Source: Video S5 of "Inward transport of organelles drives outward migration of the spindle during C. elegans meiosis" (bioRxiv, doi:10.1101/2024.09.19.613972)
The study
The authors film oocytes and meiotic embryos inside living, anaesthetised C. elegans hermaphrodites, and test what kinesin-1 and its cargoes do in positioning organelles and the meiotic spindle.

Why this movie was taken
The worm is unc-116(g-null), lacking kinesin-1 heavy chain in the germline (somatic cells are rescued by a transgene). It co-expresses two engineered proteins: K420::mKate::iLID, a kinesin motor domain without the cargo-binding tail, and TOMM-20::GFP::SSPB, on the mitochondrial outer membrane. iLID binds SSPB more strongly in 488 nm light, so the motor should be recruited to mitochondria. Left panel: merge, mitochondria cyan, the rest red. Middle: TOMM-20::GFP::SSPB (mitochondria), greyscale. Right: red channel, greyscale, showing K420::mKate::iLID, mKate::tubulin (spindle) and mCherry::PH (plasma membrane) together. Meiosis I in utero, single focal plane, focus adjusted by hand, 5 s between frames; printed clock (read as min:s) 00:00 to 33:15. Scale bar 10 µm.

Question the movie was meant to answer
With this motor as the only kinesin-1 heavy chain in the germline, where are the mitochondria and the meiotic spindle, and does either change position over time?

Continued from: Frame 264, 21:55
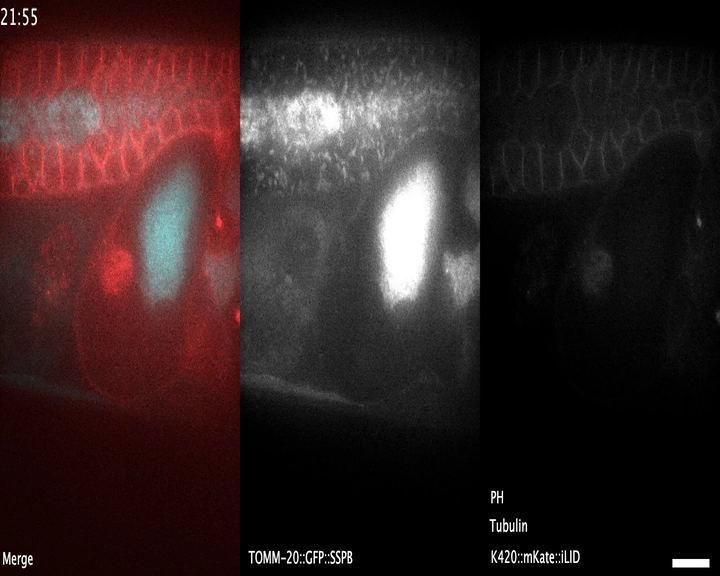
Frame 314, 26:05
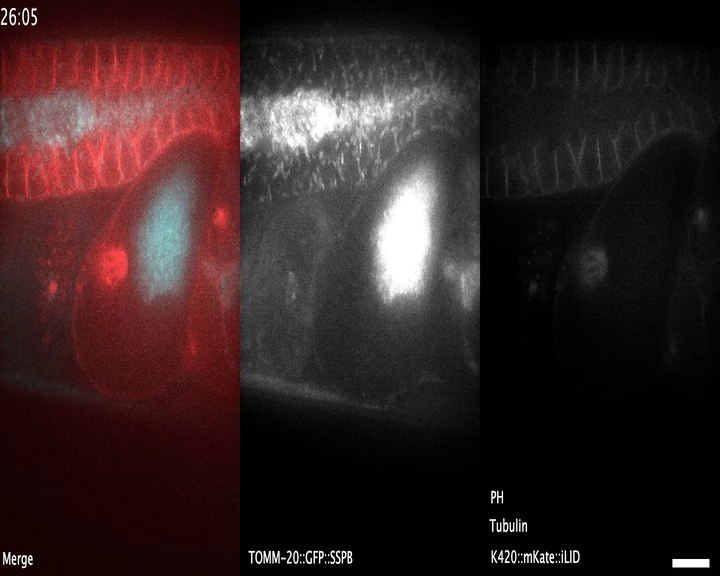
The cell has settled into a quiet period in which its meiosis I spindle first looks like a barrel. Over four minutes its outline barely changes, with no new squeeze, and its organelles keep their places.

The mitochondria stay packed in one TOMM-20 mass, about 21 by 14 µm. This is close to its earlier size, and none visibly disperse, so the clustering persists without ongoing deformation.

From about 22:45 the microtubules form a body about 8 by 6 µm whose bundles run lengthwise, with darker gaps between them that could hold the unlabelled chromosomes. This is probably a bipolar, blunt-ended metaphase spindle replacing the cage, although germ-cell outlines sharpen around 24:00, so focus helps reveal it. The poles are not sharply focused and chromosome separation is not evident.

The spindle lies about 2 µm from the clearer trailing membrane and about 3 µm from the mitochondria. It and the mass shift together by only about 1 µm, so I see no directed move to the cortex within this interval.

Behind the cell, a small TOMM-20-positive body persists from about 22:35 beside granules seen in the mCherry/mKate channel, but its identity remains uncertain.

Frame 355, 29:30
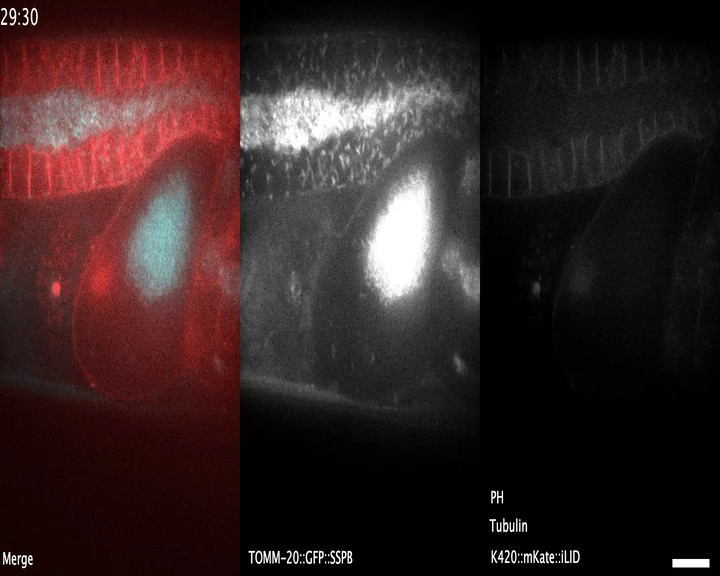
The cell remains quiet, and its mitochondria and meiosis I spindle hold their separate places beside each other. The TOMM-20 mass stays a single packed body, about 21 by 15 µm, with no mitochondria visibly leaving it.

The spindle is clearest between 27:15 and 28:55, as a barrel about 8-9 µm long and 6-7 µm wide: bundles run lengthwise between darker lanes and end in two broad, bright caps. These look like blunt poles, so the spindle is probably bipolar and in metaphase, its long axis roughly parallel to the nearby membrane. Anaphase separation is not evident. By 29:30 it is a diffuse patch; the bright spot ahead of the cell disappears at the same time, so loss of focus is more likely than disassembly.

While still sharp, the spindle edges about 2 µm toward the trailing side, whereas the mitochondria shift by only about 1 µm the same way. Its gap from the trailing membrane is now only 1-1.5 µm, so it lies beside the cortex, though whether it was pushed or drifted there cannot be told. The blurred patch cannot test its position further.

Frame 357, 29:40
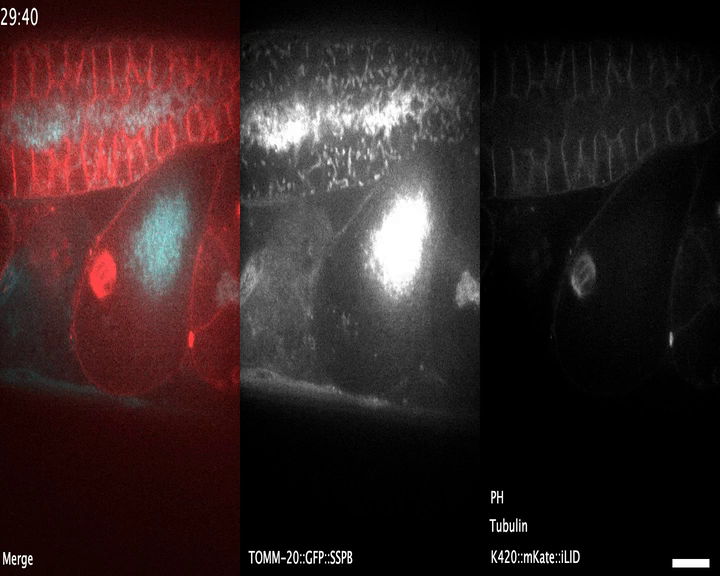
The cell still has an assembled spindle, confirming that the diffuse patch at 29:30 was a focal effect, not disassembly. In the new plane the microtubules form a bright-rimmed barrel, about 7.5 by 6 µm, with bundles running lengthwise across a darker interior that probably holds the unlabelled chromosomes. A broad bright cap closes each end, so blunt poles are visible although none is sharply pointed. Germ-cell outlines and rachis mitochondria change too, so the plane moved; the mKate/mCherry channel is simply missing at 29:35. Anaphase separation is not evident.

The spindle's edge lies only about 1 µm from the trailing membrane, its long axis roughly parallel to it, a metaphase-like side-on placement beside the cortex. The patch was already at this place, so this frame adds no new movement.

The TOMM-20 mass stays packed about 4 µm away, and its shorter outline, about 19 by 14 µm, probably reflects depth. A few stray mitochondria become visible elsewhere in the cytoplasm, so clustering is strong but not total.

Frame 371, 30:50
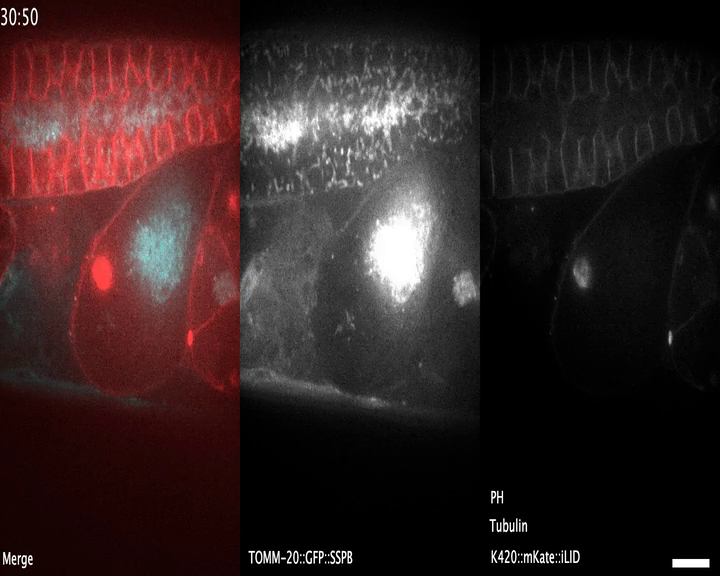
The cell's spindle appears smaller and denser, but this is probably mostly the focal plane sliding off it. The barrel seen at 29:40 persists until about 30:15, then one blunt end stays bright from 30:25 while the other end fades, and by 30:50 only a compact body about 5.5 by 4.5 µm with little central gap is left. A spindle tipping or slipping out of the plane would fade unevenly in this way. In other C. elegans work, the meiosis I spindle shortens and then rotates end-on to the cortex before anaphase (PMC13692239), so the start of shortening is possible. The germ cells and rachis change only slightly, so any focus drift is small. Rotation and chromosome separation are not evident.

The spindle's centre stays put, about 1.5 µm from the trailing membrane at its nearest edge, so it remains beside the cortex without visibly docking.

The mitochondria keep their packed mass 5-6 µm from this shrunken outline. Its upper part turns more granular, and the stray mitochondria in the cytoplasm sharpen, probably from slight refocusing rather than dispersal.

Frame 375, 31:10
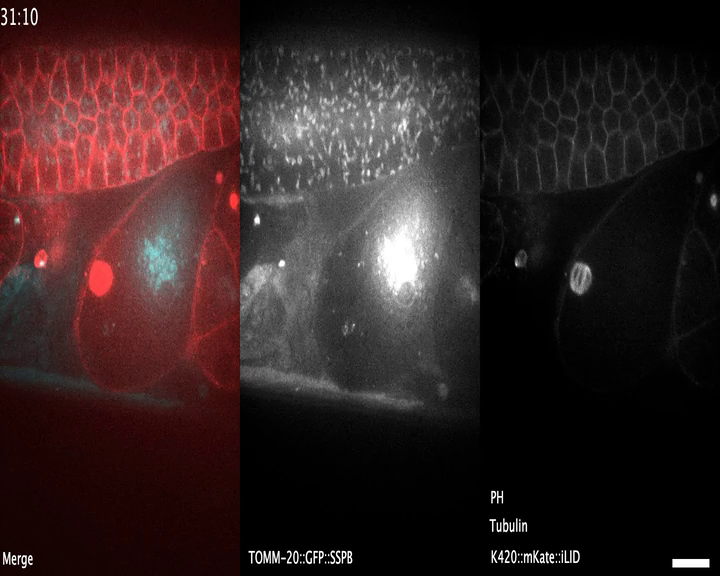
The cell's spindle has not collapsed. In the first 5 s step, by 30:55, it reappears as a bright-rimmed barrel about 5.5 µm long and equally wide, with microtubule bundles running lengthwise between dark lanes that probably hold the unlabelled chromosomes. Microtubules are unlikely to rebuild that fast, and the germ cells switch from rachis to superficial honeycomb in the same step, so the denser body at 30:50 was mainly a different slice through the array. It is nonetheless shorter along its bundles than the 7.5 µm barrel of 29:40, so some real shortening may have begun. The ends stay blunt, and anaphase separation is not evident.

The bundles lie roughly parallel to the trailing membrane, with a gap of about 1 µm or less, so the spindle is at the cortex side-on. In the last step to 31:10 they tilt by about 15°, which could be the start of rotation or a small shift of the worm.

The TOMM-20 mass looks smaller and looser-edged in this plane yet remains packed in place, with a few strays outside it. Behind the cell, small bodies pairing mCherry/mKate signal with a bright TOMM-20 dot come into view, possibly sperm or cell fragments.

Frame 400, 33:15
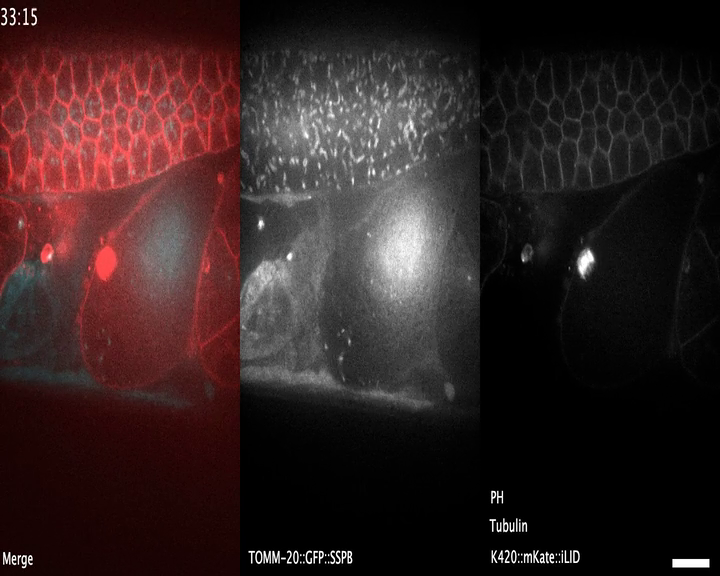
The cell's spindle rotates end-on to the cortex, shortens and probably enters early anaphase as the recording ends. Its lengthwise bundles, nearly parallel to the trailing membrane at 31:10, turn smoothly over successive frames by about 45° by 31:30 and 60° by 32:25, bringing them to within about 25° of perpendicular. Meanwhile the spindle shortens along its bundles from about 5 to under 3 µm while staying about 5 µm wide, and brightens. From about 31:50 the dark lanes break into spots on either side of a brightening centre, and the brightest microtubules move from the two ends to the middle. In other C. elegans work, the meiotic spindle shortens and rotates with dynein when the APC is activated (PMC13692239), and microtubule density shifts from poles to the midzone between separating chromosomes (PMC8225387). Chromosomes are unlabelled, so anaphase is inferred. The germ-cell honeycomb barely changes, so focus alone does not explain the turn, though tilt in depth may contribute.

The spindle slides about 2-3 µm along the trailing membrane by 31:30, then stays, its outer end within about 1 µm of it.

The TOMM-20 mass fades to a haze in place, probably leaving focus rather than dispersing; strays come and go. No polar body is seen.

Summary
In this germline, the only kinesin-1 heavy chain is a tailless motor that should carry mitochondria through iLID-SSPB. The oocytes' mitochondria were already packed into one dense, nearly round TOMM-20 mass about 16 µm across at 00:00, so the packing itself was not filmed. They stayed packed throughout; the fading by 33:15 probably reflects focus.

The germinal vesicle broke down around 07:20-08:00, when signal flooded the nuclear space. Microtubules appeared from about 10:00 and formed a cage by 12:35, apart from the mitochondria and about 3 µm from the cortex facing the germ cells. The oocyte surged into the spermatheca around 15:55-16:20, carrying mass and spindle passively, became egg-shaped, and was probably expelled into the uterus between 20:15 and 21:00. It then stayed quiet. The spindle became a blunt-ended metaphase barrel about 8 µm long, lying side-on beside the trailing membrane. From 31:10 it rotated toward end-on, shortened to under 3 µm and brightened in its middle, probably entering anaphase I. Many abrupt changes in spindle shape before that were refocusing. No polar body was seen.

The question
Largely answered for this cell. The mitochondria are in one compact mass away from most of the cortex, moving mainly with the cell (00:00, 12:35, 18:45, 26:05).

The spindle lies near the cortex during metaphase and at it at anaphase onset. Its gap to the nearest membrane in this plane is about 3 µm at 12:35, 3-4 µm at 18:45, 2 µm at 24:00, 1-1.5 µm at 28:55, about 1 µm at 29:40, and less than 1 µm at 33:15. So it starts fairly close and shifts outward by only a few micrometres, mostly as the cell leaves the spermatheca and before the spindle rotates; dynein-dependent late movement can explain the end but probably not the metaphase position. In the companion movies of the same null with only one of the two proteins, mitochondria stay spread through the oocyte and the metaphase spindle lies well inside the cell. In other work, mean metaphase gaps are 5.8 µm in the null, 2.4 µm with this mitochondria-only kinesin and 0.6 µm in controls (PMC13692239). This cell fits partial to good rescue by packed mitochondria. One cell in one plane cannot show that the mass pushed the spindle.

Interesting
1. Distal germ cells keep scattered mitochondria while oocytes cluster theirs long before ovulation, although normal packing comes at ovulation. Microtubule polarity or motor activity may change with oocyte growth. The difference is clear, its cause a guess. Test: film growing oocytes, with plus-end (EBP-2) tracking and motor quantification, in light and dark.

2. The mitochondrial mass stretches from about 19 by 17 to 23 by 12 µm during ovulation and recovers without breaking up. The motor may hold it continuously, or mitochondria may be entangled or tethered. Cohesion is well supported; the mechanism is unknown. Test: stop 488 nm light after clustering while imaging the mitochondria with a far-red dye, or depolymerise microtubules.

3. The spindle rotates and shortens at the cortex with no native kinesin-1 heavy chain in the germline, about 15 minutes after ovulation began; the motor-only companion cell shortens its spindle about 12 minutes after. Late rotation and shortening therefore do not seem to need kinesin-1's cargo tail, as expected if dynein drives rotation. I am confident of the rotation in this plane and less sure of anaphase, because chromosomes are unlabelled. Test: volumetric imaging with labelled chromosomes and separately coloured tubulin, with and without dynein, compared with wild type.

